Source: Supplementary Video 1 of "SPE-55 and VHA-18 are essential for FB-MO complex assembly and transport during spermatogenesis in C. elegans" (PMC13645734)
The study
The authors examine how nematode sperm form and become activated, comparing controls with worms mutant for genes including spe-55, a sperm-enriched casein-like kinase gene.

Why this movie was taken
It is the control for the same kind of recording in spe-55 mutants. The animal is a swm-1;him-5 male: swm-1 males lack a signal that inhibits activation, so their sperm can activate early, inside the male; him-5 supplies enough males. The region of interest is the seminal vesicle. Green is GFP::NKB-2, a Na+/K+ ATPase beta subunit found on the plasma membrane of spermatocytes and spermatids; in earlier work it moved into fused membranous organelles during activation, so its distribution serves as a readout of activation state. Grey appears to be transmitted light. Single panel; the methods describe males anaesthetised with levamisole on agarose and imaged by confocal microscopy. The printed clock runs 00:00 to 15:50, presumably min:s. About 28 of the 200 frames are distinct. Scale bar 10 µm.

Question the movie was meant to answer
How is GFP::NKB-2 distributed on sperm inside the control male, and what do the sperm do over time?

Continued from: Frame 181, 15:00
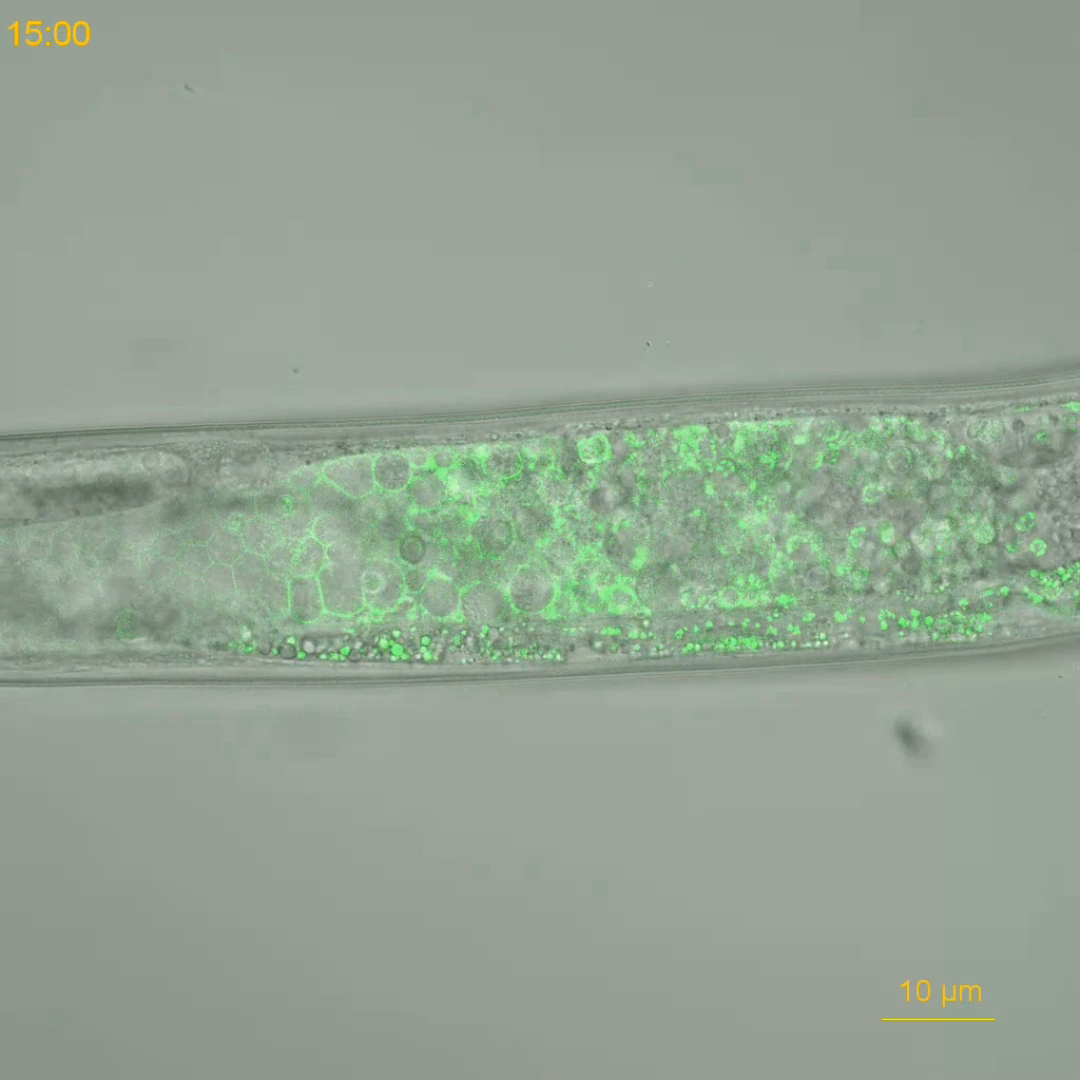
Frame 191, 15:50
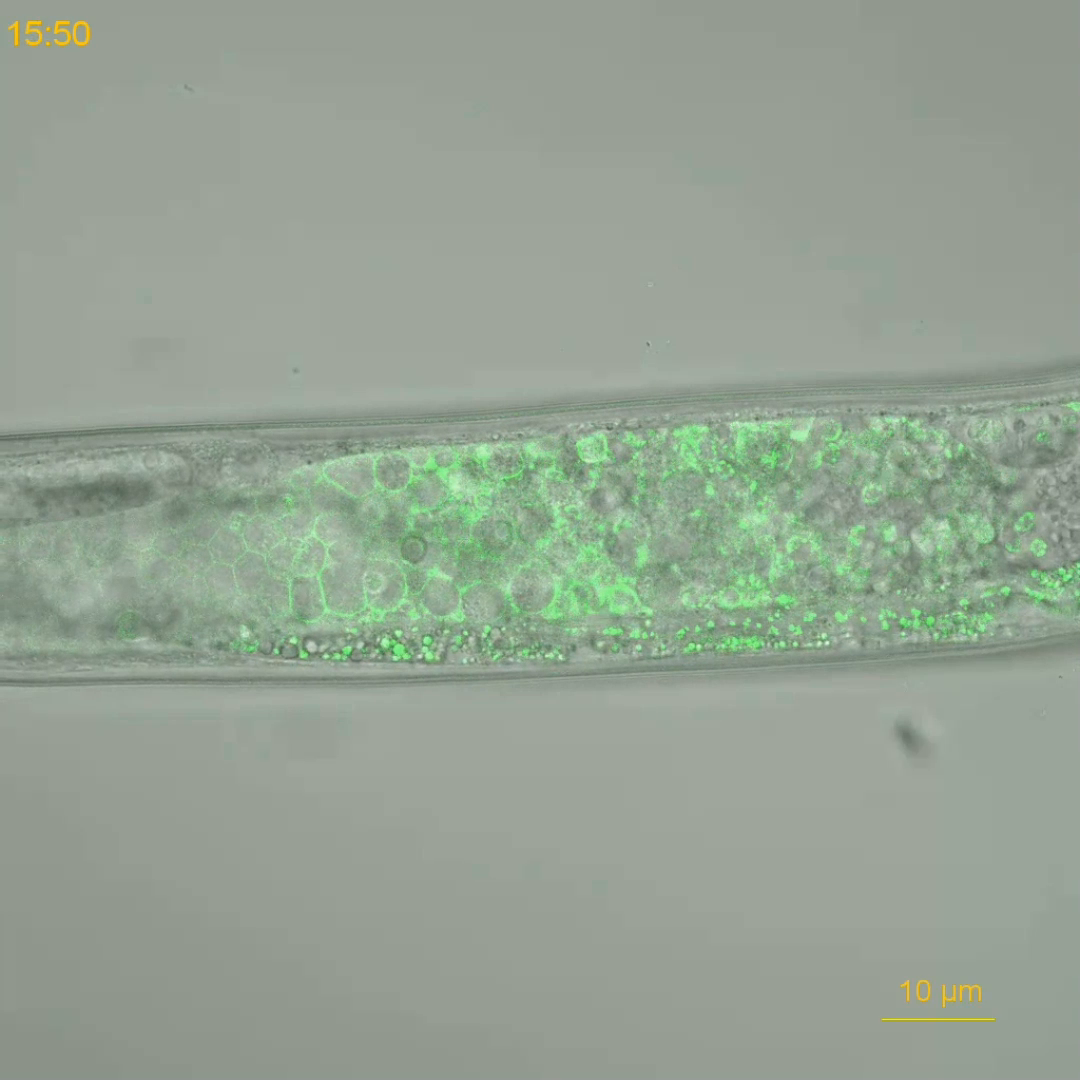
The seminal vesicle ends the recording much as it was at 15:00: the recognisable small, probable sperm barely rearrange, and the spermatocyte-like cells keep their rims and neighbours. These 50 seconds contain only one new view, so this is a quiet moment rather than proof that the cells have stopped.

The largest losses and gains are local. The compact NKB-2 patch deep in the mass narrows further, while NKB-2 strengthens in a patch along the outer wall of the vesicle. Farther upstream a rimmed cell against that wall, in view since early on, looks more angular. Straight edges suggest membrane pressed between cells or seen face-on rather than a new cap of fused organelles, and a slight focus change could contribute.

Across the movie, this control shows rimmed NKB-2 upstream and uneven, often C-shaped NKB-2 on small cells downstream, some of which appear, turn or vanish within a minute or two beside neighbours that do not. That fits motile sperm activated inside a male lacking SWM-1, but I saw no complete conversion, no definite pseudopod and no trackable path. The spe-55 comparison would rest on whether that uneven pattern and that movement are present.

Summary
The male gonad works as a production line, with maturing germ cells moving toward the seminal vesicle. Here, faint NKB-2 outlines mark a honeycomb of probable early germ cells, followed by larger rimmed, spermatocyte-like cells and then smaller, probable sperm ending at globule-filled tissue that is probably the valve or vas deferens. Activation normally awaits mating; without SWM-1, proteases can trigger it inside the male (PMC3219595), fusing membranous organelles with the plasma membrane and building a pseudopod.

At 00:00 rims and patches of NKB-2 already coexist. A C-shaped cell in the vesicle stays put to 03:20, breaks up from 04:10 and is gone by 05:50, as a capped cell appears beside it. Deeper in the mass, a horseshoe of NKB-2 shrinks from 05:00 to a granular ring and fills in by about 09:10. Two more C-shaped cells stand out at 12:30 and fade by 13:20–14:10, while an arch of crescents nearby persists. At the valve end one cell opens to a C by 05:50, becomes a horseshoe facing another way by 10:50 and closes to a ring by 14:10, beside a stable neighbour. The upstream cells only drift with the body wall. The system looks like a standing mixture of stages, with some probable sperm moving or turning individually. Early sharpening of the image exaggerates the apparent gain in detail.

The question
The movie answers this partly. The distribution is fairly clear: NKB-2 forms continuous rims on the larger upstream cells (05:00 and 10:00) and crescents, broken rims or patches on many small downstream cells (12:30 and 15:50). The latter fits fused membranous organelles in activated sperm, although grazing sections and touching membranes could mimic some patches.

What the sperm do is less clear. Single cells change place or orientation beside still neighbours, as motile sperm would, and the authors' legend describes the sperm here as highly motile. The picture, however, refreshes only about every 50 seconds. Sperm crawling at the 8.6 µm per minute measured in the uterus (PMC3561059) would travel about 7 µm between views, so fast cells cannot be followed and the lack of a track is not evidence of slow movement. Focus changes contribute, and I saw no definite pseudopod or complete rim-to-patch conversion. Activation before filming is likely, not demonstrated. The movie alone cannot show what SPE-55 does.

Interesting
1. Several small cells have C-shaped NKB-2 rims, and at the valve end one gap turns between 05:50 and 12:30 before closing, while the neighbouring cell stays stable. The gap might mark the pseudopod, with fused organelles confined to the cell body. Confidence is low to moderate. Rapid three-dimensional imaging with a major sperm protein label would test whether gaps face pseudopods and predict direction of movement.

2. NKB-2 outlines are faint in the honeycomb and stronger on the adjoining larger cells (05:00 to 15:50). Germ cells may add the pump subunit to their surface as they enter spermatocyte stages. Confidence is low to moderate, since the honeycomb also sharpens during filming and depth and membrane overlap affect brightness. Endogenously tagged NKB-2 with chromosome staging would test it.

3. Round refractile bodies lie among the spermatocyte-like cells. One sits inside an NKB-2 rim from the first clear frames (01:20), and that rim looks nearly complete by 10:50. This might be a vacuole, a nucleus or engulfed cell material such as a residual body; optical overlap could also explain it. Confidence is low. Z-stacks with DNA, somatic-membrane and phagosome markers would distinguish these.

